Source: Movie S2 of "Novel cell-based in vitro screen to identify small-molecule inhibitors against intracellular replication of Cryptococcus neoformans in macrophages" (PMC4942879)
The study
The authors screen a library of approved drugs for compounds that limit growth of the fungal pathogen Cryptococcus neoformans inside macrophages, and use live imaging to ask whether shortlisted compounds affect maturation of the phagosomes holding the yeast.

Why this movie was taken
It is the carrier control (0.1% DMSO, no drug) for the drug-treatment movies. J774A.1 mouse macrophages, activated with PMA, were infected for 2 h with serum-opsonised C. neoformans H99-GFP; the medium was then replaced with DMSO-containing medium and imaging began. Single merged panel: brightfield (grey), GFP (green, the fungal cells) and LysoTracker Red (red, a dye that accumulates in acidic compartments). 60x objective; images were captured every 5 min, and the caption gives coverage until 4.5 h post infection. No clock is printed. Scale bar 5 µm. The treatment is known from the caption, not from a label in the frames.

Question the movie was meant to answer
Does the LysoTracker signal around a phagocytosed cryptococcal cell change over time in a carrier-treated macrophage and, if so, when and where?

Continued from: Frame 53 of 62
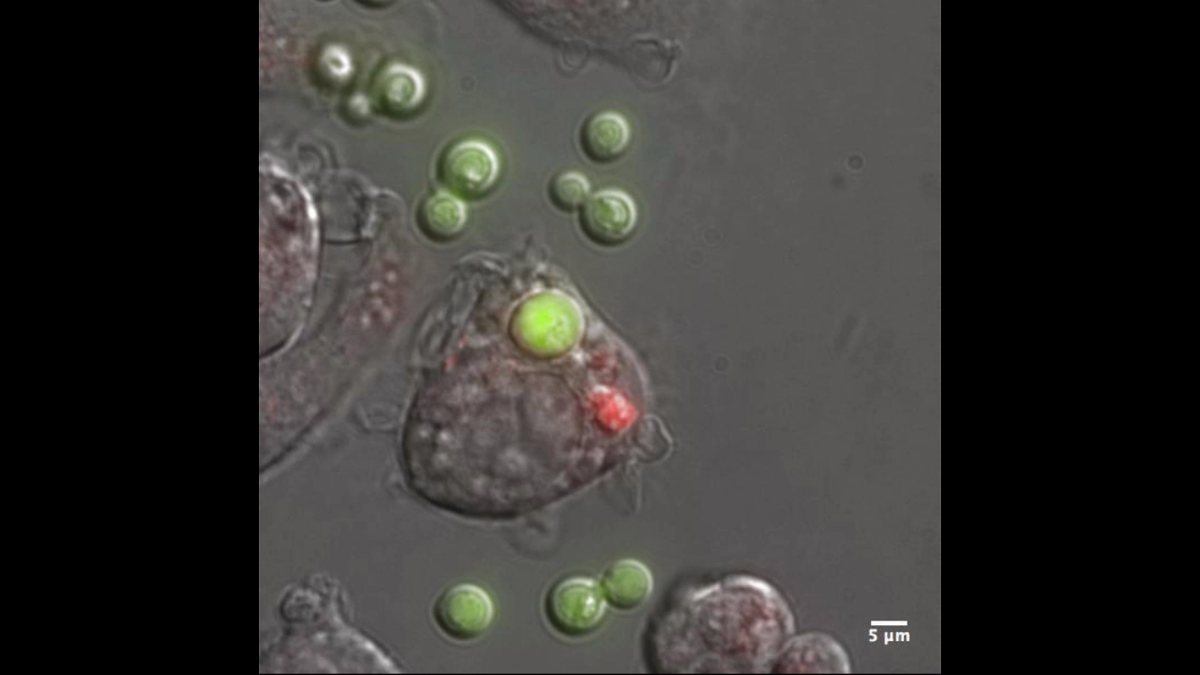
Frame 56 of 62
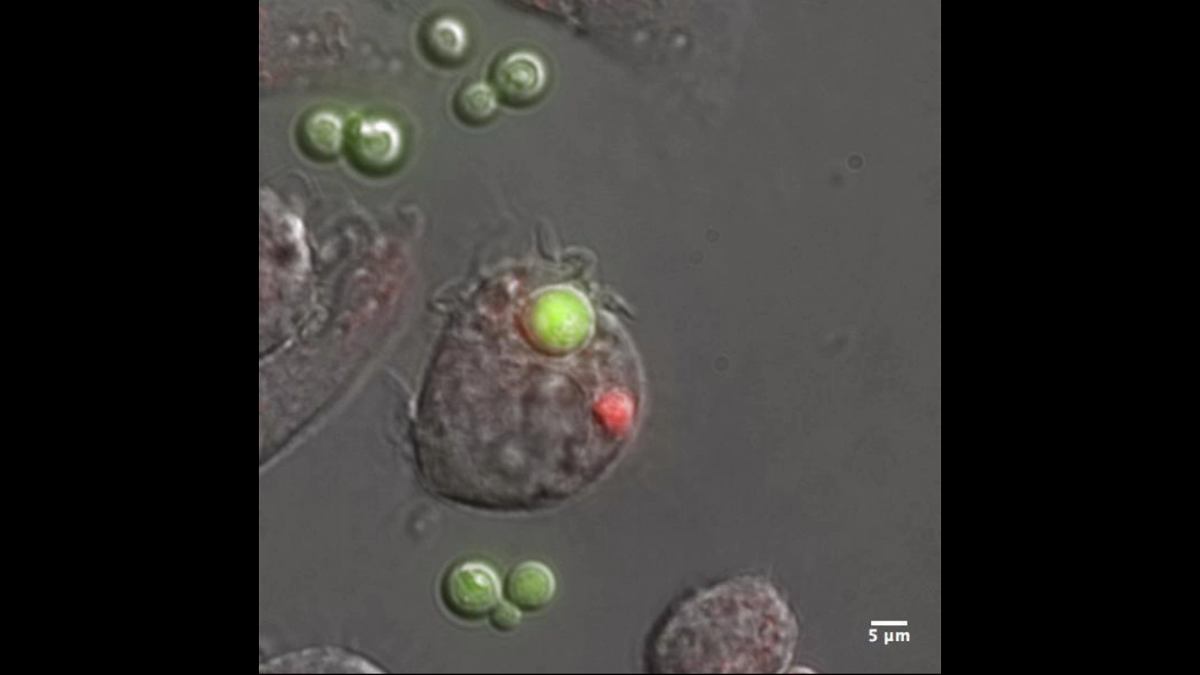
The macrophage is bringing acidic vesicles to the yeast's other side, giving a progressive but one-sided contact rather than a sealed acidic rim. The loose LysoTracker cluster between the yeast and the dense body breaks up, while signal builds over successive intervals on the flank away from that body, ending as a weak crescent beside vesicles in the ruffled cap. Lysosomes probably regrouped there, but acidifying macropinosomes or limited fusion with the phagosome could also contribute. The dense body briefly spreads, then tightens almost where it began, so no transfer is shown.

The phagosome-bearing tip flattens and the cell rounds up, withdrawing most ruffles on its dense-body flank and broad end. New folds replace the cap's ruffles, consistent with rapid actin turnover without migration.

The neighbour that had split is flattening and growing an angular edge again, with its smaller partner beside it at first. Recovery like this argues against death and supports completed cell division.

Outside, a bud appears at one pair's junction and enlarges across three frames, and the earlier small bud keeps growing on its mother. The internalised yeast remains GFP-positive and unbudded.

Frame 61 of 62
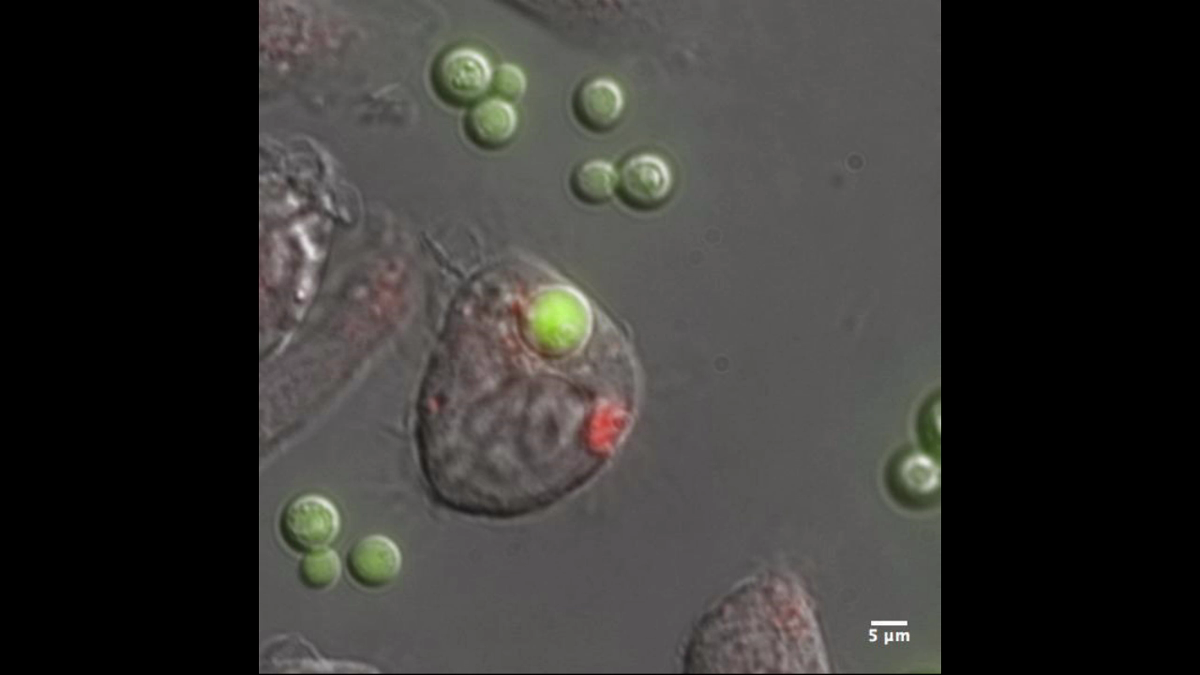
The macrophage keeps delivering acidic vesicles to one side of the yeast, and even near the end of the movie they do not seal it in a strongly acidic phagosome. The weak LysoTracker crescent fades, a discrete bright spot appears on the yeast's cell-body side, and signal then spreads as a beaded string along the flank away from the dense body. Separate beads favour docked or passing lysosomes over an acidified lumen, though limited fusion remains possible.

The dense body loosens, approaches the yeast slightly, then backs off, ending granular and about 2 µm farther away. The yeast barely moves, so this is probably lysosome-cluster movement or local reshaping, without visible transfer.

The ruffled cap collapses through brief loops and folds, leaving a smooth tip with two thin projections, so protrusion is subsiding.

Outside, two buds enlarge on their mothers, and one older daughter separates from its mother. The internalised yeast remains GFP-positive and unbudded; GFP alone does not establish its viability.

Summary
A macrophage normally acidifies a phagosome by fusing it with endosomes and lysosomes while V-ATPase pumps in protons; LysoTracker reports that acidity. Here one PMA-activated macrophage held one GFP-positive yeast throughout. Of the 62 frames, 13 repeat the one before (1–2, 6–7, 11–12 and so on), leaving 49 time points, or about 240 min at 5 min each. Starting near 2 h post infection, that would still exceed the caption's 4.5 h, so these times are provisional.

At the start, acidic vesicles touched one side of the yeast while a dense acidic cluster lay across the cell. Signal over the yeast rose to about 20 min (frame 5), and a weak but continuous rim surrounded it at about 25 min (frame 8). Both had faded by 45 min (frame 13). By 75 min (frame 20) the cell had reversed polarity and a one-sided patch had returned. From 135 to 240 min (frames 35–61), vesicles repeatedly gathered, switched sides and dispersed. The dense cluster moved along the flank but remained separate. The macrophage stopped crawling, ruffled and finally rounded. A neighbour retracted and rounded by 105 min (frame 28), split with blebbing at about 180 min (frame 46) and then respread, so it probably divided. Free yeasts budded outside, whereas the internalised yeast stayed round and unbudded.

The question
Yes, but briefly and weakly. LysoTracker signal over the yeast peaked in frames 5–8 and fell about fivefold by frame 13; the rim was weakly continuous in frame 8. Limited early acidification that was then lost, or vesicles passing above and below, could explain it. Bleaching does not, because the dense cluster hardly dimmed over those frames. Afterwards signal was one-sided: a patch by 20, a flank crescent in 39 that was gone by 40, a cell-body arc in 45 that split in 46, and a beaded string in 61. No strong, lasting acidification followed. In the study's D9-treated movie, by contrast, the dye came to fill the yeast itself. LysoTracker also dimmed in neighbouring cells over the movie, so late weak acidification could be missed. Merged images with uncertain focus cannot exclude brief fusion or change before imaging, and one yeast cannot establish the typical control response.

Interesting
1. The early rim appeared and vanished within about 20 min. In other work, many Cryptococcus phagosomes acidify and then neutralise (PMC9538179), and fungal urease raises phagosomal pH (PMC6021110). I am confident the signal fell, but not that it lay in the lumen. Image a pH dye on the yeast surface with galectin-3 to separate neutralisation from leakage.

2. The internalised yeast never visibly budded, while free yeasts did (frames 28–61). Phagosomal stress, dormancy or death could explain this. The difference is clear, but comes from one cell; a hidden bud is possible. Track many internalised yeasts, then test regrowth and viability after release.

3. The dense acidic cluster persisted about 240 min without visibly joining the phagosome, and neighbours showed no equally bright mass. Its signal fell by about two-thirds, probably partly through bleaching. It could be a lysosome store or an older degradative compartment; I am confident it persisted, but not of its identity. Image LAMP1, a preloaded dextran and tubulin in three dimensions, comparing uninfected cells.

4. The infected macrophage ruffled near free yeasts but was not seen ingesting another. Daughters formed after opsonisation may lack opsonin, capsule may block binding, or drift may limit contact. Moderate confidence in the observation, low in the cause. Add freshly opsonised and acapsular yeasts and score uptake with an outside-only stain.

